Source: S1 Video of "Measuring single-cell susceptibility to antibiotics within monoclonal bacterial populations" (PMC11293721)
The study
The authors trap E. coli in an array of about 500 stationary water-in-oil droplets (about 2 nl each, held in 120 µm square wells called anchors) on a microfluidic chip, and follow each droplet with and without the antibiotic ciprofloxacin.

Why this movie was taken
It is the no-antibiotic condition. The cells are E. coli W3110 carrying a red fluorescent protein (RFP) reporter induced with IPTG, in minimal medium with glucose at 37 °C. Bright signal (shown in grey) is RFP from bacteria; the oil and chip are not labelled. Cells are distributed at random among the droplets at loading, so starting numbers differ. The whole chip is shown as one panel, stitched from smaller fields, with droplets in 13 staggered rows. The printed clock runs from 06:00 h to 12:30 h in the usable frames; the methods give 30 min between images for growth measurements. Some frames of the file are repeats. Scale bar 500 µm.

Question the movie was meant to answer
Without antibiotic, how do the RFP signal and the appearance of the bacteria in each droplet change over time, and how do droplets compare with one another?

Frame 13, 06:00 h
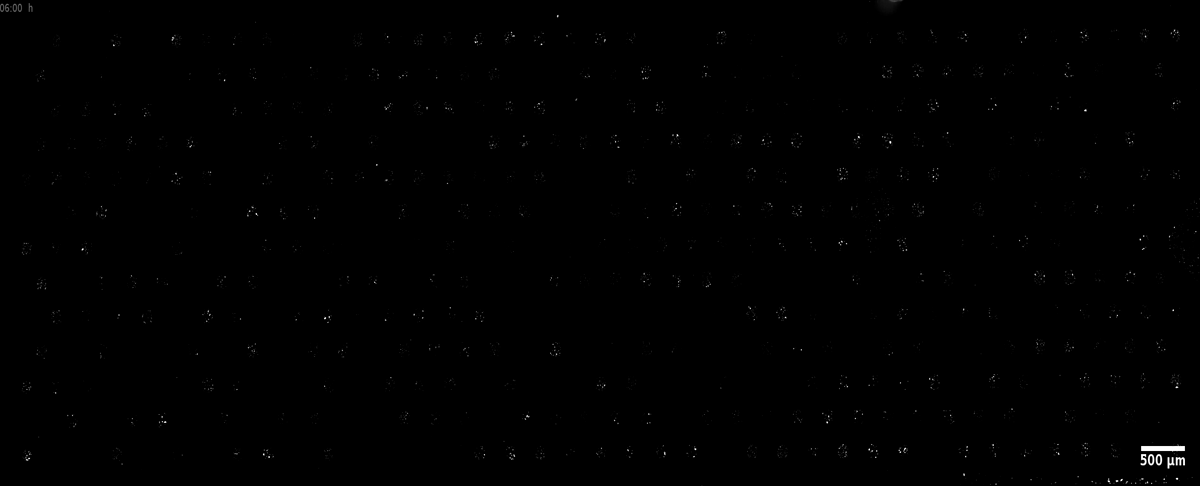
Each 2 nl droplet is a closed batch culture: a few E. coli sealed in by oil with a fixed supply of glucose and minimal medium. IPTG relieves Lac repression, so the cells make RFP. Droplet signal therefore reports both how many cells there are and how much mature RFP each carries. Growth both makes new RFP and dilutes it by division. Random loading should give roughly Poisson-distributed founders, including some empty droplets. With no ciprofloxacin to poison gyrase and topoisomerase IV, this run shows what unhindered descendants of those founders do, and how much droplets differ without any drug.

At 06:00 h the populations are still sparse. Occupied droplets hold separate RFP-positive points, from one or two to perhaps a few tens, scattered across the droplet rather than gathered in one mass. Each point is probably a single cell or a small cluster of siblings; individual rods are not resolved. Many anchors look dark, either because they hold no bacteria or because their cells are too dim or out of focus. Points also differ in brightness even within a droplet, which could reflect unequal RFP content, clustering or focal depth. Growth is probably already under way: chip-wide RFP has roughly doubled since 05:00 and points have become more numerous, although rising RFP per cell and the dim cut-off of the display add to that gain.

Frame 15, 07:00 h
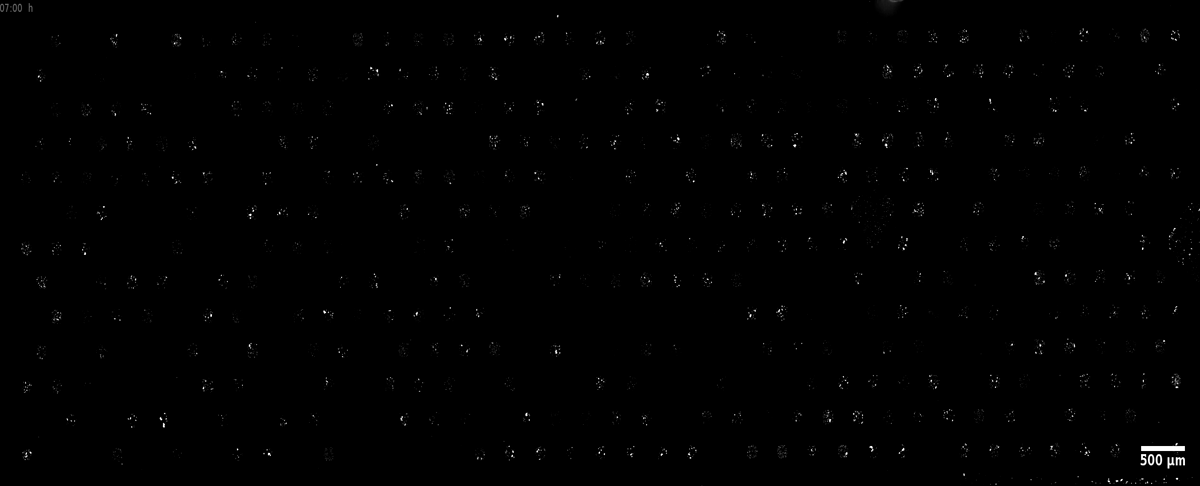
The occupied droplets gain RFP across the whole chip, which fits bacteria that are growing and still making the induced reporter. The gain is already clear at 06:30 and continues to 07:00. In other cultures on glucose minimal medium at 37 °C, E. coli doubles in roughly an hour, so about one division would be expected here. Points brighten more obviously than they multiply, and several droplets now hold a few larger, intense spots. Siblings are probably staying together or clumping, although RFP still accumulating per cell or focus could contribute.

Several anchors that looked nearly dark at 06:00 now show cells, so some were dim rather than empty. Others stay dark, as expected if they received no founders. The points change arrangement between images, so the cells or clusters are not fixed in place. One population spreads over a much wider area than a normal anchor, probably in a merged droplet, and remains dim and dispersed.

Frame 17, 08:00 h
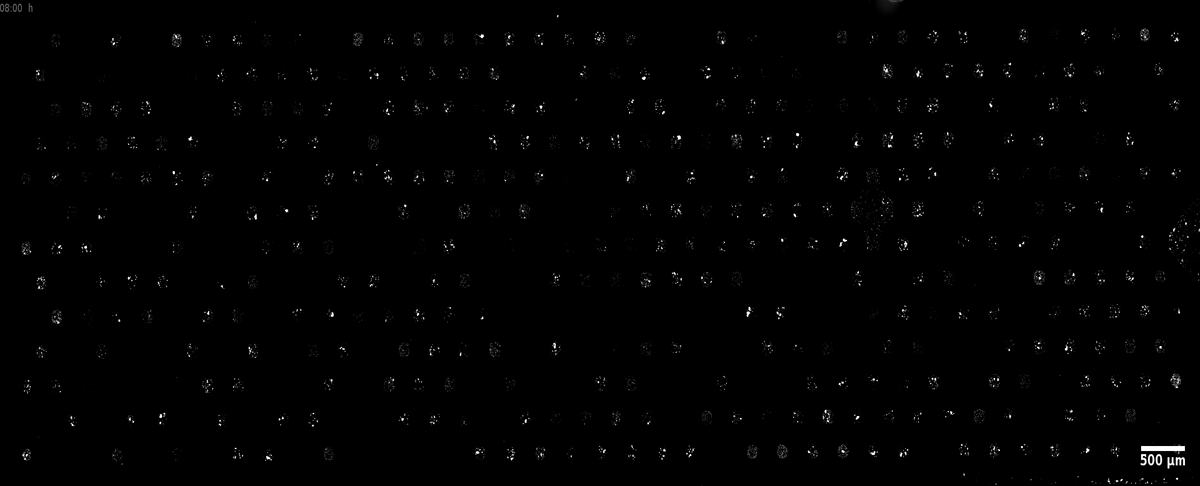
The bacteria keep growing through both half-hours, and their populations begin to take two forms. In many droplets RFP concentrates into a few large, intense masses. Some separate spots give way to fewer, bigger ones, so clusters are probably sticking together as well as enlarging by division. The likeliest adhesin is antigen 43: W3110 growing exponentially at 37 °C aggregates through it, with the help of flagellar motility, and not through curli (PMC5056481). Nothing here identifies it, however. Other droplets fill with many small, dim points, as expected if daughters separate and stay suspended. Spot brightness therefore probably depends largely on how many cells are packed together, so neither spot number nor peak brightness alone measures population size.

The wide population becomes easier to see. Its dispersed cells occupy four neighbouring anchors and the space between them, which supports a merged droplet. Weak populations also gain signal but still lag behind their neighbours, perhaps because of fewer founders or later growth. Many dark anchors stay dark, consistent with no founders.

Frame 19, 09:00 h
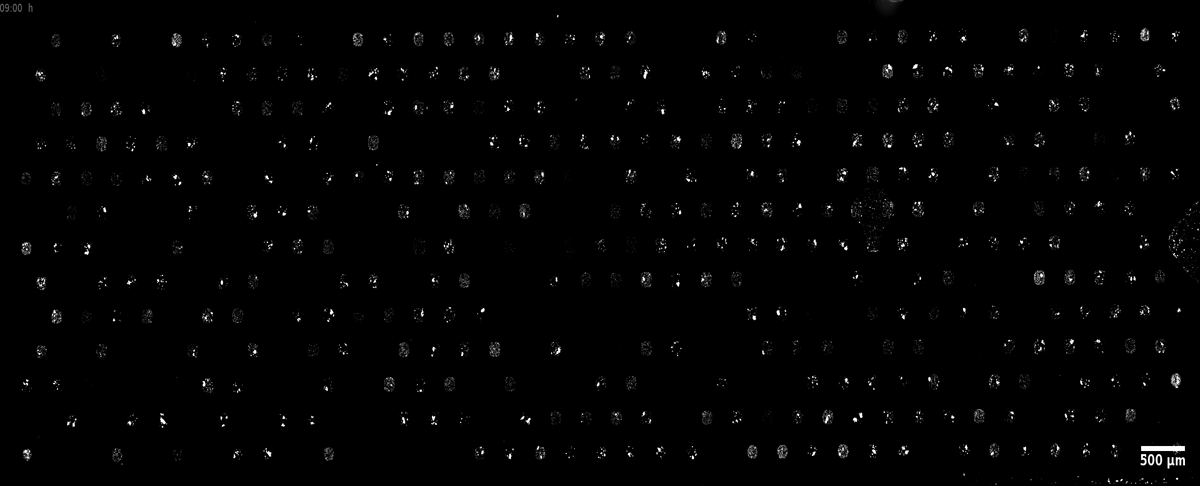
The bacteria keep dividing through both half-hours, and dispersed populations now become crowded enough to reveal the shape of their droplets. Many droplets that held scattered dim points are filled edge to edge with fine RFP-positive points, as expected when daughters stay suspended. The clumped and dispersed forms I separated at 08:00 are not exclusive: several droplets now carry intense masses among many small points, so some cells probably aggregate while siblings remain free. Masses rearrange between images, so clustering may be partly reversible, although focus could contribute.

The two forms also gain signal differently. Dispersed populations about double their RFP in this hour, while clumped ones gain only about half again. Cells packed in a mass may grow more slowly, but overlap, focus and display saturation would also hide new cells there.

In the merged droplet, cells remain dispersed but look denser over the anchor positions than between them. The deeper wells probably stack more cells along the line of sight, so this need not mean faster local growth.

A few nearly invisible populations emerge, so lagging droplets are growing too. The steady doubling of dispersed populations gives no sign yet that glucose or oxygen limits growth.

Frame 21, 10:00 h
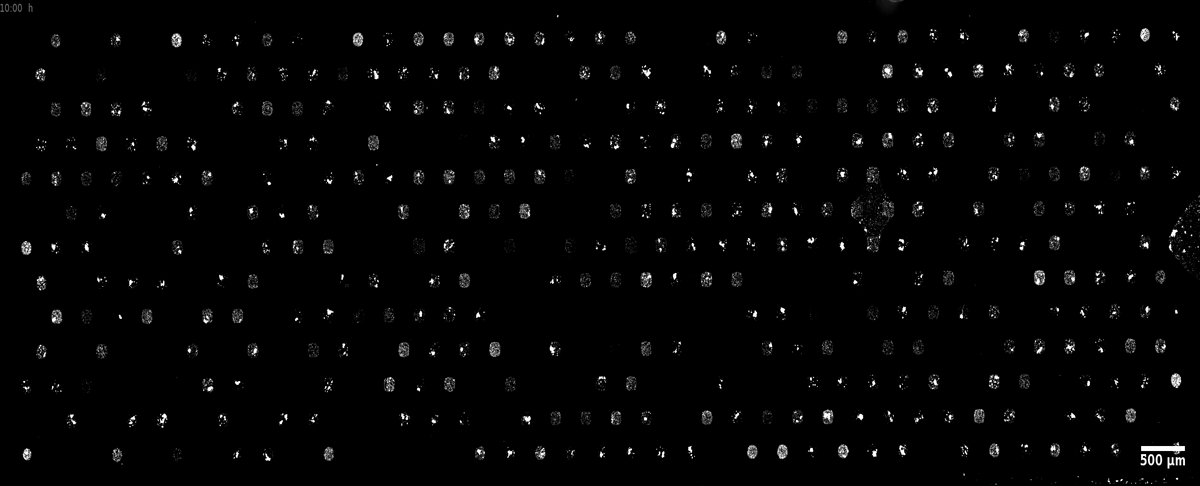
The populations keep growing through both half-hours, and the split between clumping and dispersed cells largely persists. Fine-grained populations again about double their RFP without forming masses, while in clumped droplets the largest mass roughly doubles in area and the number of bright foci hardly changes, so new cells join existing masses rather than starting new ones. That persistence suggests the trait is inherited from the founders. In E. coli K-12, antigen 43 switches on and off heritably by phase variation (PMC5056481); founders in different states could give clumped, dispersed or mixed droplets, but that is a guess.

Volume alone does not decide the outcome. In the merged droplet, cells stay dispersed as they thicken, whereas the large population at the chip's edge goes from scattered points to intense masses by 09:30, and these lie along its inner margin by 10:00. Aggregates there probably collect at the oil interface or are carried by slow flow.

Lagging populations are still gaining RFP, so there is no chip-wide arrest. The cores of the masses are already display-saturated in about two-thirds of occupied droplets, so the slower gain of clumped populations cannot be read as stationary phase.

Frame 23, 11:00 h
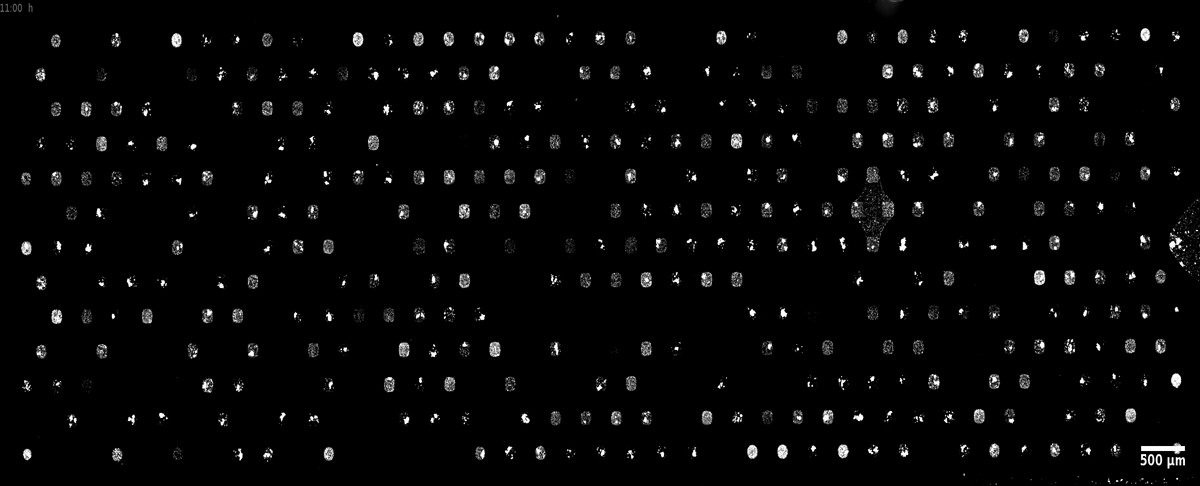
The bacteria keep growing through both half-hours, and their aggregates keep enlarging and changing shape. Most clumped droplets hold one dominant mass, as they did an hour ago. In a minority masses join, and in about as many they separate, so aggregation looks like a moving balance of collision, sticking and detachment rather than simple consolidation. In W3110, cells are known to leave and rejoin antigen 43 aggregates (PMC5056481). Meanwhile fine-grained populations thicken, and the densest approach uniform, display-saturated signal. Even some of the dimmest populations gain RFP, so differences in timing or founder number still separate the droplets.

Several droplets that had mostly discrete masses now hold one dominant mass within a field of fine points. Free cells are therefore increasing alongside aggregates, either shed from them or descended from non-sticking founders. This weakens my 10:00 suggestion that each droplet inherits one fixed behaviour; mixed or switching cells fit better.

The merged droplet brightens over all four anchors and in the space between. A thin line of cells now traces its edge, and a fainter one the edge population, so some cells may gather at the oil interface, though droplet curvature could produce this. In the edge population, masses coalesce at the inner corner while many cells remain dispersed, so aggregation there is also incomplete.

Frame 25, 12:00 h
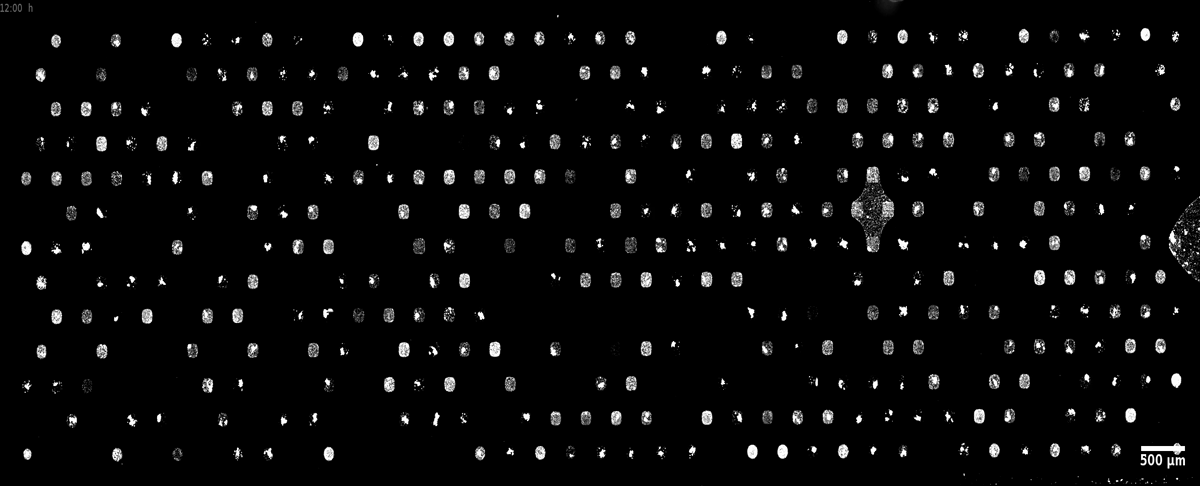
The bacteria are still growing through both half-hours, most visibly in the merged droplet, whose RFP nearly doubles. Its dispersed cells brighten over all four anchors and thicken in the shallow space between, without forming large masses. The lines of cells along its edge and along the edge population brighten too, so some cells probably sit at the oil interface, though droplet curvature could contribute. The edge population becomes denser throughout while keeping many separate clusters, so its masses have not simply merged into one.

In ordinary clumped droplets, many aggregates become more compact, and the share with a single dominant mass rises to nearly nine in ten by 12:00, suggesting continued cohesion, although brightening can make neighbouring masses look joined. Fine-grained populations brighten too, but unevenly: a few remain barely visible at 12:00. The faintest three carry roughly 15 to 100 times less RFP than a typical droplet, equal to four or more doublings. If all grew at the same rate, founder number would probably explain only one or two. Two of the three have gained RFP at least as fast as other dispersed populations over the last hour or so, so a late start or little RFP per cell fits them better than slow growth. Gains elsewhere argue against chip-wide nutrient exhaustion, although saturated droplets could already be slowing unseen.

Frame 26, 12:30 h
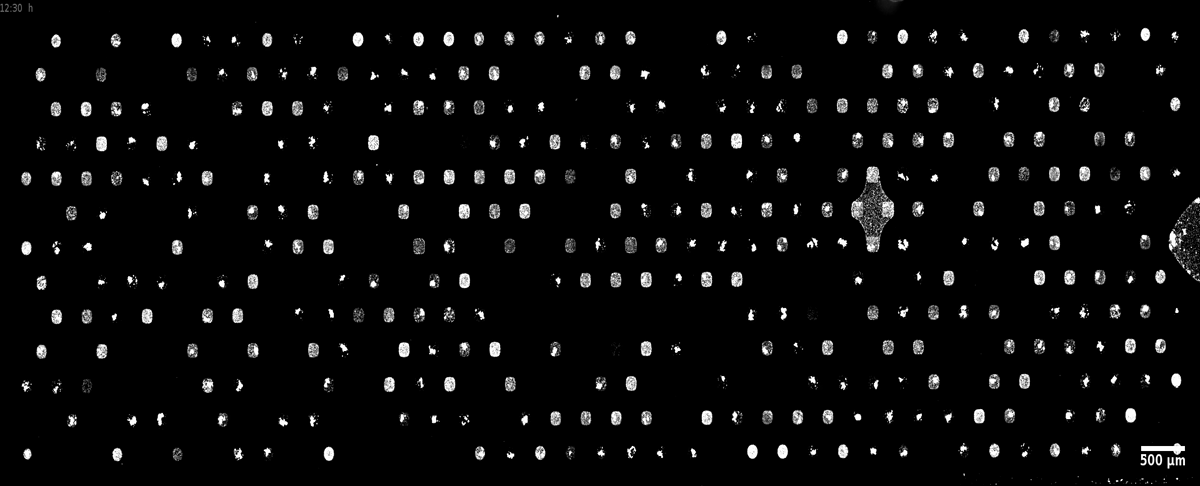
The bacteria still grow wherever the reporter is not saturated. Unsaturated fine-grained populations gain about a third in this half-hour, and the merged droplet does the same over its anchors and in the space between. The whole-chip gain is much smaller, about an eighth, largely because many droplets have reached the display limit; the densest may also be slowing. The line of cells along the merged droplet's edge brightens only in step with its interior, so there is no sign that cells are still accumulating at the oil interface. Faint stragglers also gain RFP and so remain active, though the very faintest stays at the edge of detection and its growth cannot be judged.

Aggregates rearrange in both directions. Some become more compact or gather nearby points, while others open into lobes or break into smaller pieces, and the two about balance. Adhesion probably competes with flow, cell motion or growth strain, although tumbling and focus also change their outlines.

Without drug, then, most visible populations expand, yet droplets still differ widely in RFP and clumping. Founder number probably contributes, alongside lag, expression and adhesion. Total RFP would compare droplets better than spot counts, but only while their masses are unsaturated.

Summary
Each occupied droplet is a closed E. coli batch culture, with glucose, minimal medium and IPTG sealed in by oil. Its RFP signal combines cell number with RFP per cell. At 06:00 h the populations are sparse, separate points. They are probably already descendants of the founders, since the dim images from the first six hours show RFP rising and points multiplying. From 07:00 to 08:00 RFP rises across the chip, and dim populations emerge in some anchors that had looked dark. By 08:00 some populations gather into intense masses while others remain dispersed. From 09:00 to 10:00 the dispersed cells thicken until they fill their droplets with fine points, whereas masses in clumped droplets grow larger and come to be dominated by one. By 11:00 mixed droplets, with one mass among free cells, are common. By 12:30 the densest droplets are display-saturated, the merged droplet is filled and outlined, and aggregates have both compacted and broken apart. Growth probably drives the overall rise, with adhesion and motion setting the arrangement. No chip-wide arrest is visible.

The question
The movie answers this partly. Without drug, RFP increases in nearly all visibly occupied droplets: scattered points at 06:00 h become brighter, denser populations by 08:00 and 10:00, and many fill their droplets by 12:30. Dispersed populations double their RFP in about an hour until at least 10:00, close to W3110's doubling time of about 62 minutes in another glucose mineral medium (PMC9472385). Droplets differ widely. About 70% of anchors end occupied, which under random loading would mean about 1.2 founders per droplet. Some end uniformly filled, some hold compact clumps, some mix both, a few stay faint and about 30% stay dark. Growth in clumps, final yield and the cause of the differences are not settled, because founders are mostly too dim to count, single cells are unresolved, clumps hide cell number and bright droplets saturate. In the companion close-up at 7 ng/ml ciprofloxacin, cells elongate into filaments by 06:00, yet masses among free cells appear there later too, so clumping is not peculiar to untreated cells.

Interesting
First, genetically similar populations clump or stay dispersed in neighbouring droplets, clearly from 08:00 onward. Switching of antigen 43 could explain this, since W3110 aggregation at 37 °C needs that adhesin and flagellar motility (PMC5056481). I am confident of the difference but not of the cause; flu or fliC deletions, or an antigen 43 reporter, would test it. Clumping might also alter drug exposure, which matching each droplet's form to survival would show.

Second, populations are out of step. Most reach the same low RFP level at times spread over about 3.5 hours, and a few remain faint at 12:30. That spread is several doublings, more than a few extra founders would give. At least two of the faintest rise as fast as other dispersed populations, so a long lag or weak RFP expression seems likelier than slow growth, but I am unsure which. Brighter imaging from loading, with a constitutive second reporter and plating of recovered droplets, would separate these.

Third, cells outline the merged droplet and the edge population from about 11:00, suggesting adsorption at the oil interface. My confidence is low, since curvature or depth could produce a rim, the merged droplet's outline does not strengthen relative to its interior, and in another emulsion live E. coli appeared to prefer the water phase (PMC9785555). Confocal sections, or a changed surfactant, would test it.

